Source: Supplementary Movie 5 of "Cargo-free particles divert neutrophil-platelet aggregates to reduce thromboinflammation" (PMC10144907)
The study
The authors test whether drug-free polymer particles injected into blood affect how platelets and neutrophils attach to inflamed vessel walls, in human blood flowing over cultured endothelium and in living mice.

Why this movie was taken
It shows one treatment group. A 3-4-week-old female C57BL/6 mouse received lipopolysaccharide (LPS) into the peritoneum to cause systemic inflammation, and 2 h later an injection behind the eye of 2 µm polystyrene particles carrying antibodies against E-selectin and ICAM-1 ('targeted intervention'). About 3 h after LPS, the anaesthetised mouse's mesentery was exposed and a vessel (typically about 150 µm wide) filmed through a 25x objective. Blue: neutrophils (anti-Ly6G Brilliant Violet 421). Red: platelets (anti-GP1b DyLight 649). Green: particles (FITC). Single merged view. The printed clock runs from 0 to about 53.7 s over 60 frames, roughly 0.9 s apart (the methods state 100 ms). Scale bar 10 µm. The authors counted cells as firmly adherent if they did not move throughout a video.

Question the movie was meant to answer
In an LPS-treated mouse given targeted particles after inflammation began, how do neutrophils, platelets and particles behave in the mesenteric vessel?

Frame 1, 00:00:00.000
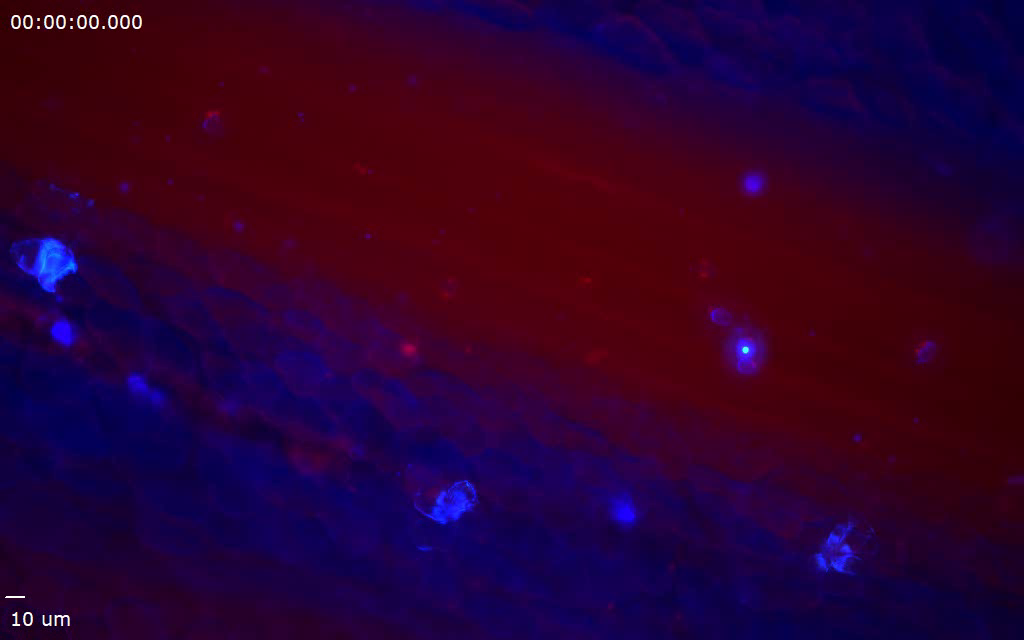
This is an inflamed mesenteric vessel, where endothelium, neutrophils and platelets meet under flow. LPS normally drives endothelium to display E-selectin, which slows passing neutrophils into rolling, and ICAM-1, which their activated β2 integrins grip for firm arrest. Platelets can join through GPIb or P-selectin, binding the wall or other cells. The injected particles carry antibodies against E-selectin and ICAM-1, so they could occupy the inflamed wall, or collide with cells near it, and alter this recruitment. The movie tests which cells hold on.

About 3 h after LPS, circulating platelets, probably with some free anti-GP1b antibody, fill the lumen with a diffuse glow that outlines a vessel of roughly 150 µm. Some GP1b-positive spots stand alone, probably platelets or small clusters; others sit around faint, rounded, cell-sized bodies, probably leukocytes with little Ly6G that carry platelets. There is no large thrombus. Ly6G-positive neutrophils are sparse: a few rounded bodies lie over the lumen, one as a blurred disc near the far wall upstream, and others beside the vessel. One intense FITC point, probably a particle, coincides with Ly6G signal and a little platelet signal, suggesting a particle–neutrophil contact, though its glare could mimic overlap. The ragged, roughly 30 µm bodies outside the lumen are too large for single neutrophils; they may be autofluorescent tissue cells or debris. A single frame cannot separate adherent cells from moving ones.

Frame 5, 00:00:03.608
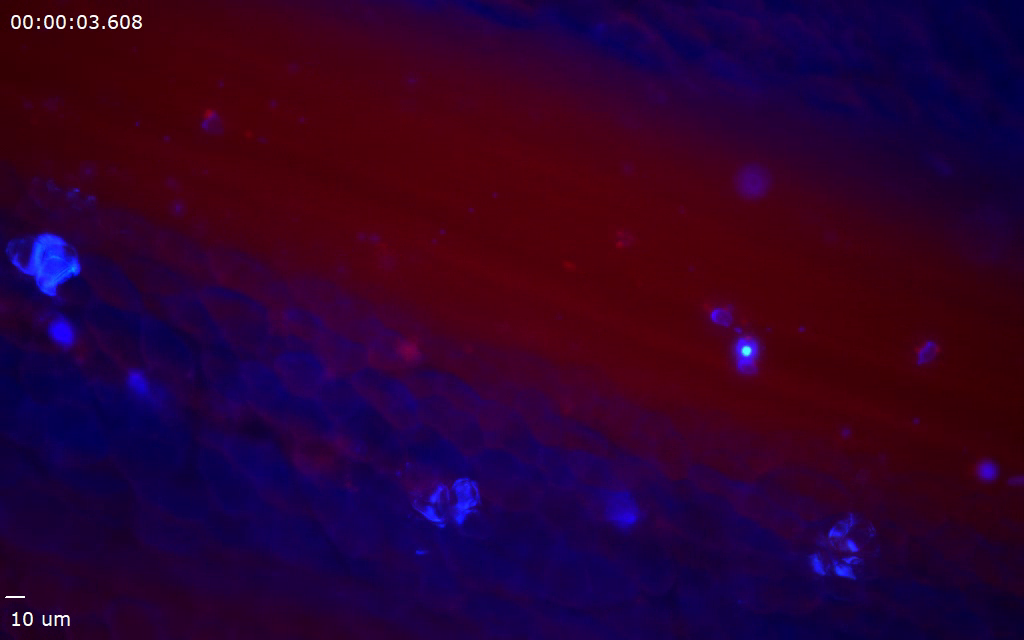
The inflamed wall is now separating two populations: cells that hold and cells that only creep along it. Two of the movers are rounded bodies about 7–8 µm across with faint Ly6G signal and several GP1b spots at their rims, so they are probably leukocytes carrying platelets, either monocytes or weakly labelled neutrophils. They advance downstream about 35 and 43 µm (10–12 µm/s). A GP1b spot with no visible cell covers only about 12 µm (3 µm/s), as a platelet or small cluster might on short-lived bonds such as GPIb with endothelial ligands. All are far slower than typical venular blood, so they probably travel on bonds that break and reform under shear.

Meanwhile, the Ly6G-positive cell with the particle, its close neighbour and a few other neutrophil- or platelet-labelled bodies keep their places. The particle stays with its cell, supporting real contact, though not showing whether it binds the neutrophil or the endothelium beside it. One rounded neutrophil newly appears near the upstream end; its motion before this is unseen, so rolling is only a guess. A focus shift explains the blurred neutrophil near the far wall and the altered ragged bodies.

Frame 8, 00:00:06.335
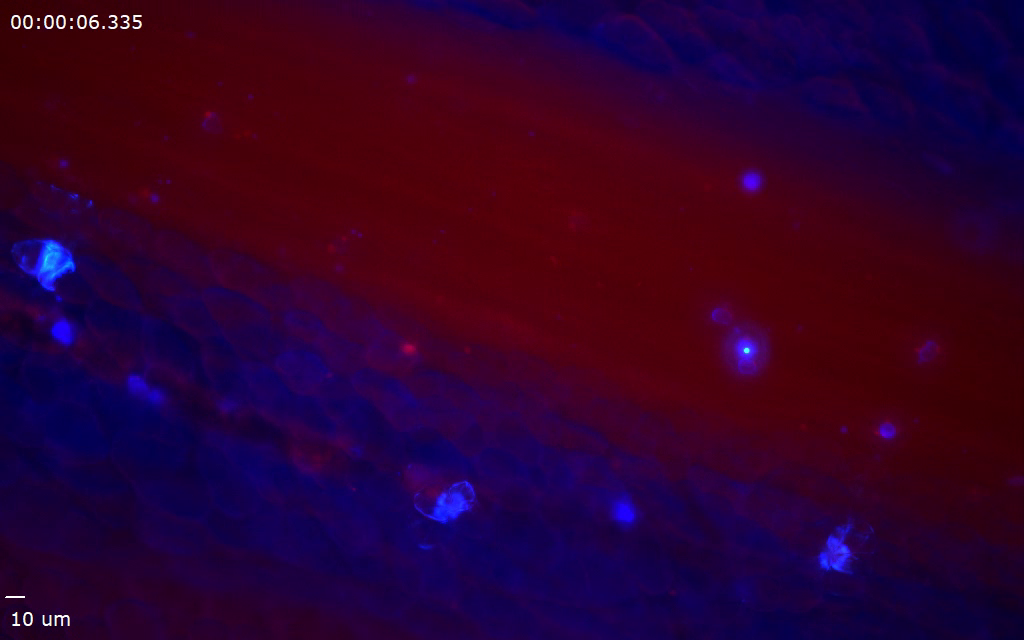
The neutrophil that appeared near the upstream end is now rolling, which settles what the last note could only guess. It travels downstream without stopping, about 55 µm in 2.7 s, or roughly 20 µm/s. Such travel suits selectin bonds that form at its front and break at its rear, with too little β2-integrin grip on ICAM-1 for arrest. Some selectin ligand therefore probably remains accessible, either P-selectin, which surgical exposure alone can bring to the venular surface in mice (PMC4396399), or E-selectin not covered by particles. GP1b signal at its edge suggests an attached platelet, although a delay between channels could shift the signal.

The two platelet-carrying cells in mid-lumen creep the same way at about 9 µm/s and the separate platelet spot at about 3 µm/s, again suggesting transient bonds.

The particle and its Ly6G-positive partner stay put while the roller approaches upstream, as do the neighbouring cell and the one upstream. The neutrophil near the far wall also holds position and only comes into focus. These are candidates for firm adhesion, though a few seconds is too short to call it.

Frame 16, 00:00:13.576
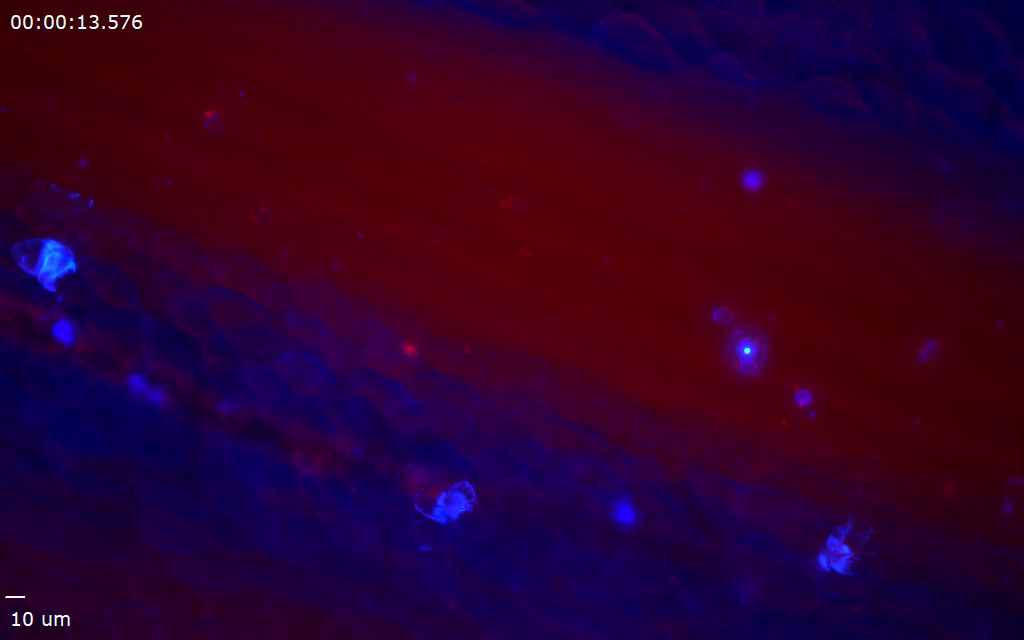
The rolling neutrophil brakes, then speeds up again, so its bonds with the wall are not uniform. From about 20 µm/s earlier it slows to roughly 3 µm/s around 9–10 s, then reaches about 13 µm/s by 13.6 s. More selectin bonds, or brief β2-integrin grip on ICAM-1, probably slowed it, but arrest did not follow. Patchy endothelial ligand, particle masking or changing local shear could each explain this; no particle is visible touching it. GP1b signal shifts around its rim as it goes, as attached platelets might on a turning cell.

Ahead of it, a small faint Ly6G-labelled body, about 4 µm across and so too small for a whole neutrophil, and a GP1b-positive spot creep downstream at only about 1–3 µm/s. The neutrophil touches the first in projection and overtakes it without carrying it along. Farther downstream, the two platelet-carrying cells keep moving at about 5–6 µm/s, with no visible growth into a thrombus.

The particle-bearing neutrophil, its neighbour, the cell upstream and the one near the far wall have held throughout the 13.6 s, strengthening the case for firm adhesion.

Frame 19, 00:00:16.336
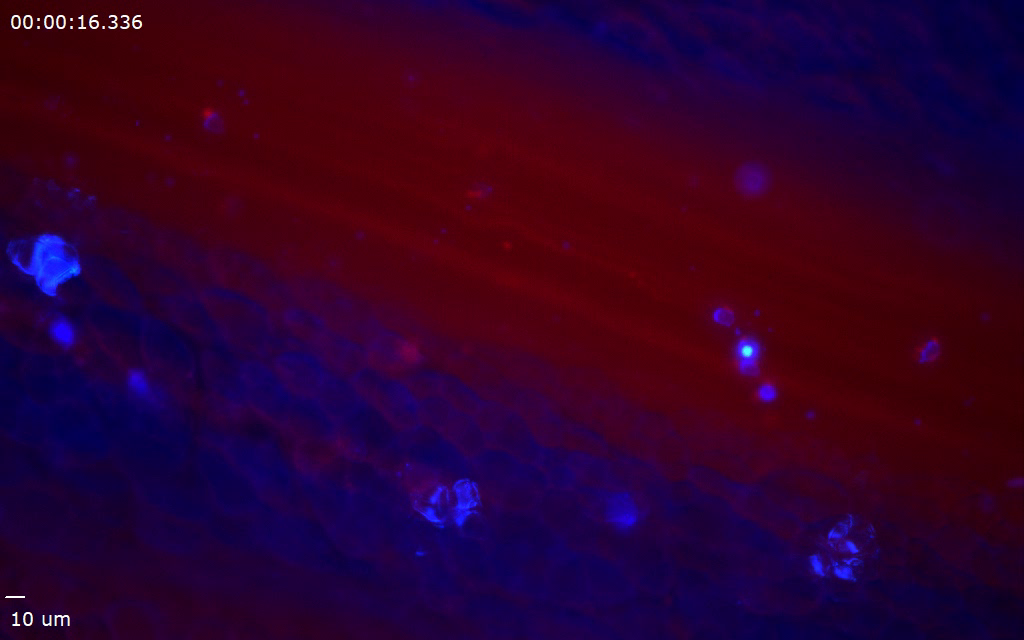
The rolling neutrophil is braking a second time. It slows from about 13 µm/s to roughly 8 µm/s, then 6 µm/s, and by 16.3 s lies only a few micrometres from the particle-bearing neutrophil. More selectin bonds probably explain this, though slower local flow near adherent cells could contribute. It has not arrested or touched its neighbour, so capture by an adherent neutrophil remains only a possibility.

The particle now blurs while the Ly6G-positive cell beside it sharpens, so they sit at different depths and slightly offset. Their overlap therefore weakens as proof of contact; the particle may instead be held by endothelium.

Downstream, one platelet-carrying cell creeps about 18 µm, its GP1b spots gathered on its leading side, consistent with bonds breaking and reforming. Nearer the downstream end, a weakly Ly6G-positive cell capped by GP1b signal holds still, as it has from the start, probably a platelet–neutrophil pair. GP1b streaks along the lumen suggest much faster blood still passing these wall-bound cells, with no occluding thrombus.

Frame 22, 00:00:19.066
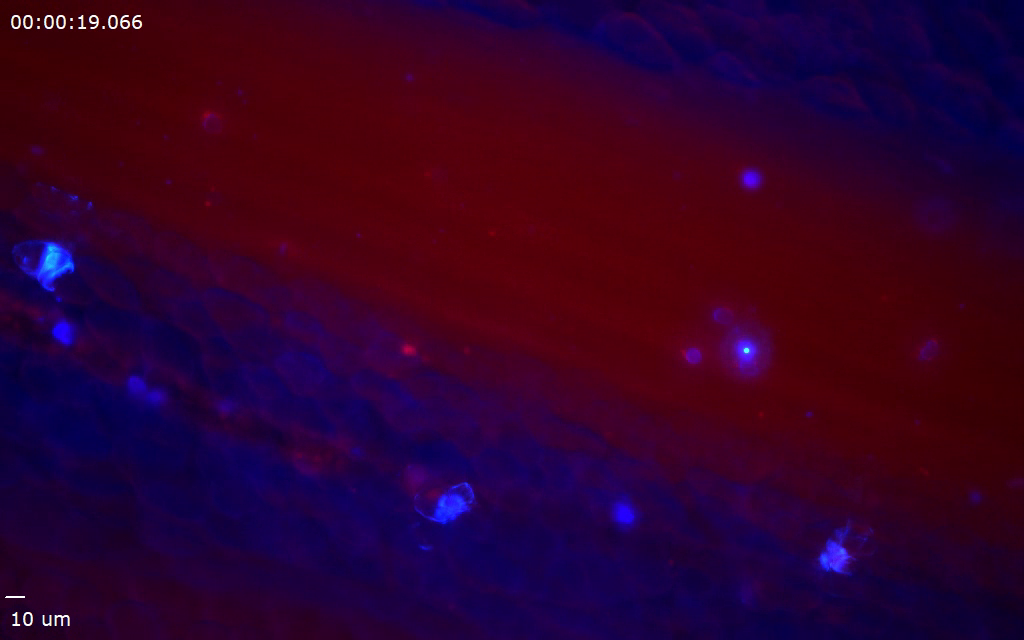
The rolling neutrophil passes the particle-bearing neutrophil without being captured, then jumps ahead downstream. It travels at about 10 µm/s from 16.3 to 18.2 s, so the braking seen earlier did not lead to arrest. It overlaps the held cell's edge in projection, then covers roughly 24–26 µm in the next 0.9 s (nearly 30 µm/s), its fastest step yet. Loss of selectin bonds, fewer accessible ligands on this stretch of wall, or stronger local shear could explain the release. If the two cells touched, the contact did not hold; they may simply have passed at different depths.

The particle stays in place, sharpening while Ly6G signal around it blurs, which again suggests that its depth differs from its partner's. Its neighbours also hold, as do the far-wall neutrophil and the downstream platelet–neutrophil body, now adherent for longer.

The platelet-carrying cell in mid-lumen advances about 25 µm at a fairly even 8–10 µm/s, several GP1b spots still on its rim. The platelets therefore stay bound to it while it probably rolls, and no thrombus forms behind it.

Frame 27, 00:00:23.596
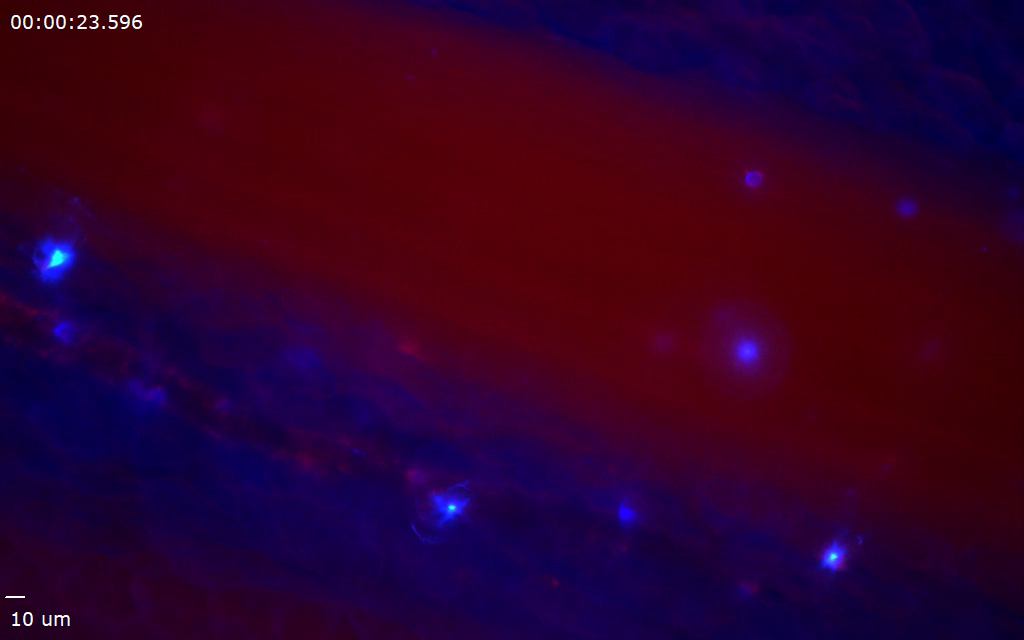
The rolling neutrophil's sprint was brief: its bonds with the wall hold it back again just downstream of the particle-bearing cell. It creeps about 15–17 µm in 4.5 s, slowing from roughly 4 to 1–2 µm/s, then quickening to about 5 µm/s. Renewed selectin bonding probably explains this, with brief integrin grip possible, but it still does not arrest.

A second neutrophil, near the far wall upstream, is also rolling, at about 3–4 µm/s. It was an out-of-focus disc at the movie's start and has travelled roughly 37 µm by 21 s, about 2 µm/s, so focus only makes it clearer. It too suggests that some selectin ligand remains available despite the particles.

The far-wall neutrophil ahead of it, the particle-bearing cell and the downstream platelet–neutrophil body hold, as does a GP1b-positive spot about 6 µm long at the near wall, probably a small adherent platelet cluster. The platelet-carrying cell in mid-lumen moves on faster, at roughly 15–20 µm/s, until defocus hides it. That same defocus dims the particle and platelets, so their fading is not evidence of detachment.

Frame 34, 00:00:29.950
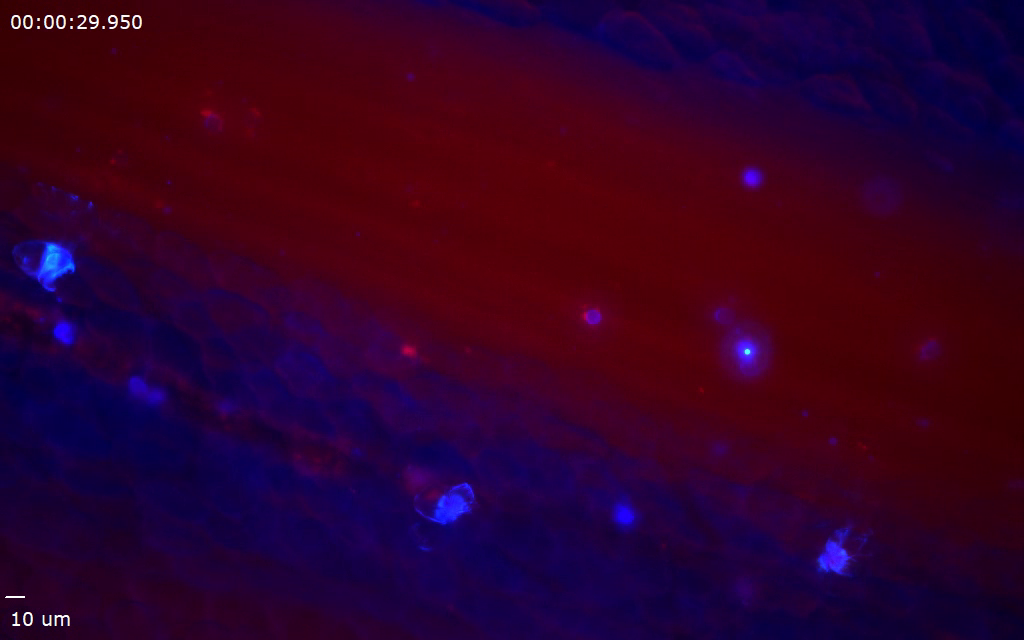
The first rolling neutrophil stays on weak, renewable bonds: it travels about 39 µm in 6.4 s, quickening from roughly 4 to 8 µm/s and then easing to 4–5 µm/s, still without arrest. GP1b signal reappears at its edge, so a platelet may be riding with it, although channel delay could still shift the signal. The second roller slows to about 2 µm/s. Its blurring comes from a focus shift, so it does not show detachment.

The same shift brings the particle back sharply in its old place, supporting the view that its dimming was not detachment. Its partner, the far-wall neutrophil and the adherent platelet cluster near the opposite wall have also kept their positions. The downstream platelet–neutrophil body again shows weak Ly6G signal with GP1b at its edge. Because it is stationary, channel delay cannot explain that offset, which strengthens the case for a heteroaggregate. A separate GP1b spot has come to rest beside it since 19 s, hidden by defocus when it arrived. Just upstream, another faint, rounded cell with GP1b spots on its rim is approaching, probably a further platelet-carrying leukocyte; no growing thrombus appears.

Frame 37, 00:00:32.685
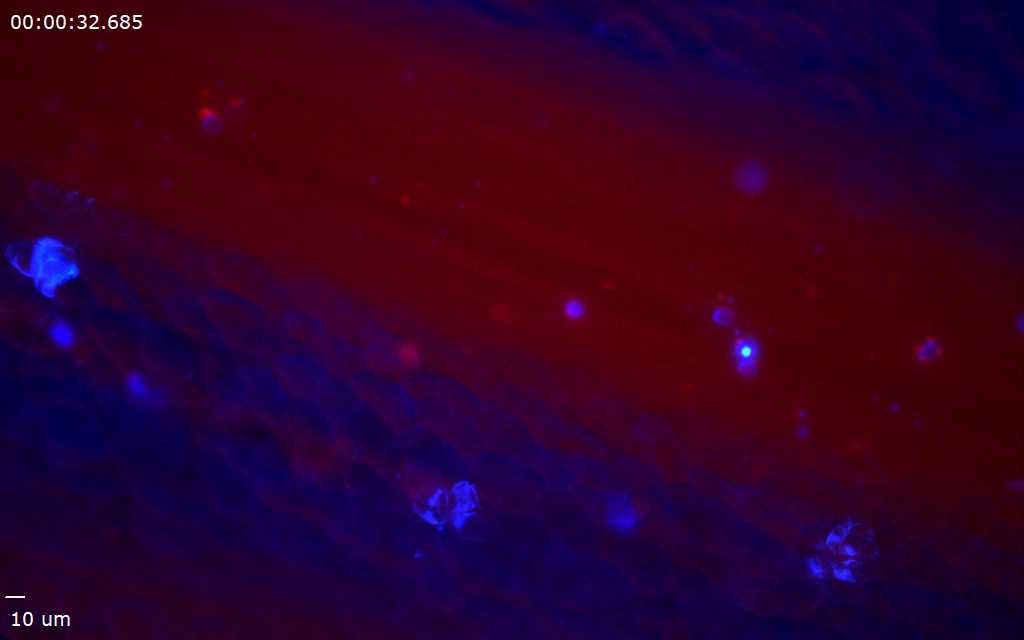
The same inflamed wall still holds some cells while others roll. The first roller has covered about 11 µm in 2.7 s, slowing from about 5 to 3 µm/s without stopping, consistent with selectin bonds turning over and perhaps slightly more integrin grip. The second roller still creeps at roughly 2–3 µm/s.

The adherent cells upstream now resolve as Ly6G rims, as expected of a surface label. Small GP1b spots beside the particle-bearing cell's neighbour and on the upstream cell, some already faintly there at the start, suggest that more than one held neutrophil carries platelets. The particle sits at the edge of its Ly6G-positive partner, which makes contact plausible again but leaves depth unresolved.

Near the downstream platelet–neutrophil body, the mover resolves as a faint, rounded, cell-sized body with GP1b spots on its rim. It creeps at about 3–4 µm/s, closing from roughly 22 to 14 µm centre to centre without yet joining it. Here platelets travel as cargo on a probable leukocyte, and the two platelet-bearing cells are about to meet. No thrombus grows.

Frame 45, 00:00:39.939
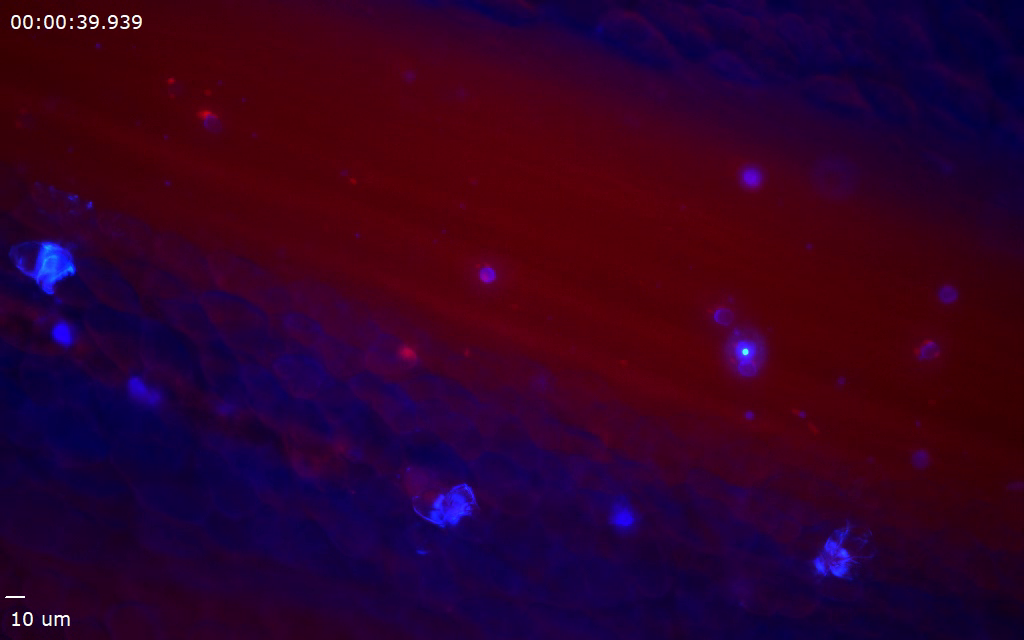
Rolling is continuing to recruit cells: a third Ly6G-positive neutrophil enters from upstream and rolls about 40 µm at an average of about 6 µm/s. A fourth appears nearer the near wall by 38 s; its first two steps are roughly 21 and 15 µm/s, so slow rolling is less certain. The first roller quickens unevenly, averaging 6–7 µm/s with steps between 4 and 10 µm/s, while the second keeps to about 2–3 µm/s. None arrests, so selectin ligands probably remain accessible here, with too little integrin bonding to stop these cells.

The platelet-carrying cell reaches the downstream platelet–neutrophil body at about 34–37 s. Their GP1b patches merge in projection while it slows to around 3 µm/s, then it leaves at 5–7 µm/s with GP1b spots still on its rim. Any bridge through shared platelets was too weak to capture it. A small Ly6G-labelled body creeps near the particle-bearing cell, then pauses for about a second, too briefly to call adhesion.

The particle, its partner, the other held neutrophils and the near-wall platelet cluster remain fixed. A second, smaller GP1b spot beside that cluster has held since the movie began.

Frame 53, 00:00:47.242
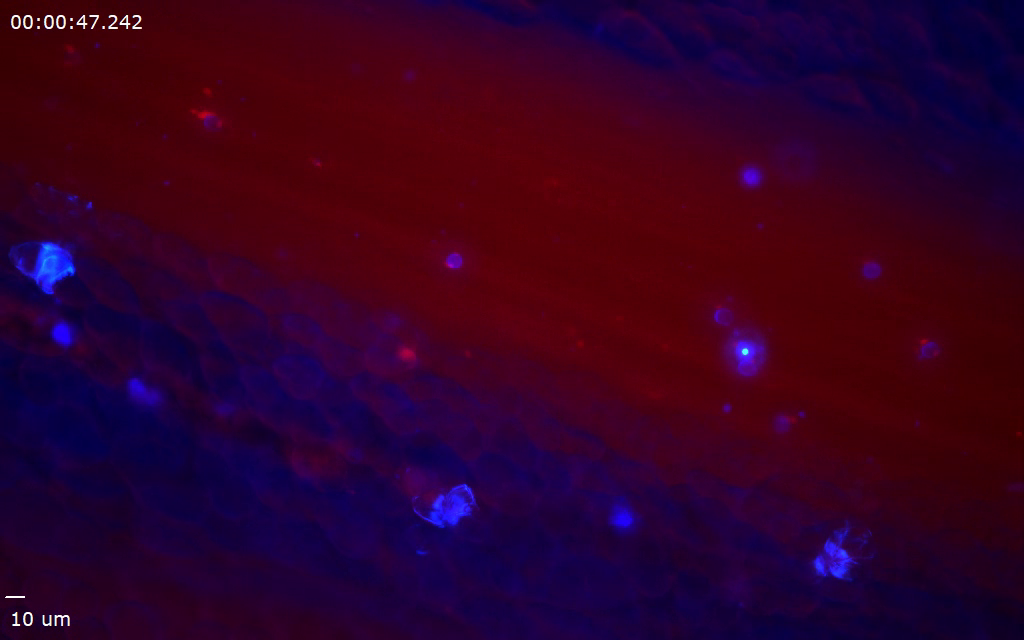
The inflamed wall is still supporting rolling without converting it to arrest, and all four rollers remain mobile. The first slows from about 7 to 1–2 µm/s, then quickens to about 3 µm/s. GP1b signal stays at its edge even in this near-pause, when channel delay would shift it little, so it probably carries a platelet. The second averages about 3 µm/s and is nearing the held far-wall neutrophil; the third slows to about 3 µm/s, then reaches about 8 µm/s. Such uneven travel suggests selectin bonds renewing over patchy ligand.

The fourth is now clearly a roller: it travels at 7–15 µm/s, then about 7 µm/s as it reaches GP1b spots near the near wall. Platelet P-selectin binding neutrophil PSGL-1 might add drag, though overlap does not prove contact.

The small Ly6G-labelled body resumes creeping, so its pause was not firm adhesion. The downstream platelet–neutrophil body holds while GP1b signal spreads along its downstream side as a short tail, about three times the area it had at 4 s in similar focus. It is therefore probably collecting platelets. The particle, its partner and the other held neutrophils remain fixed at 47 s.

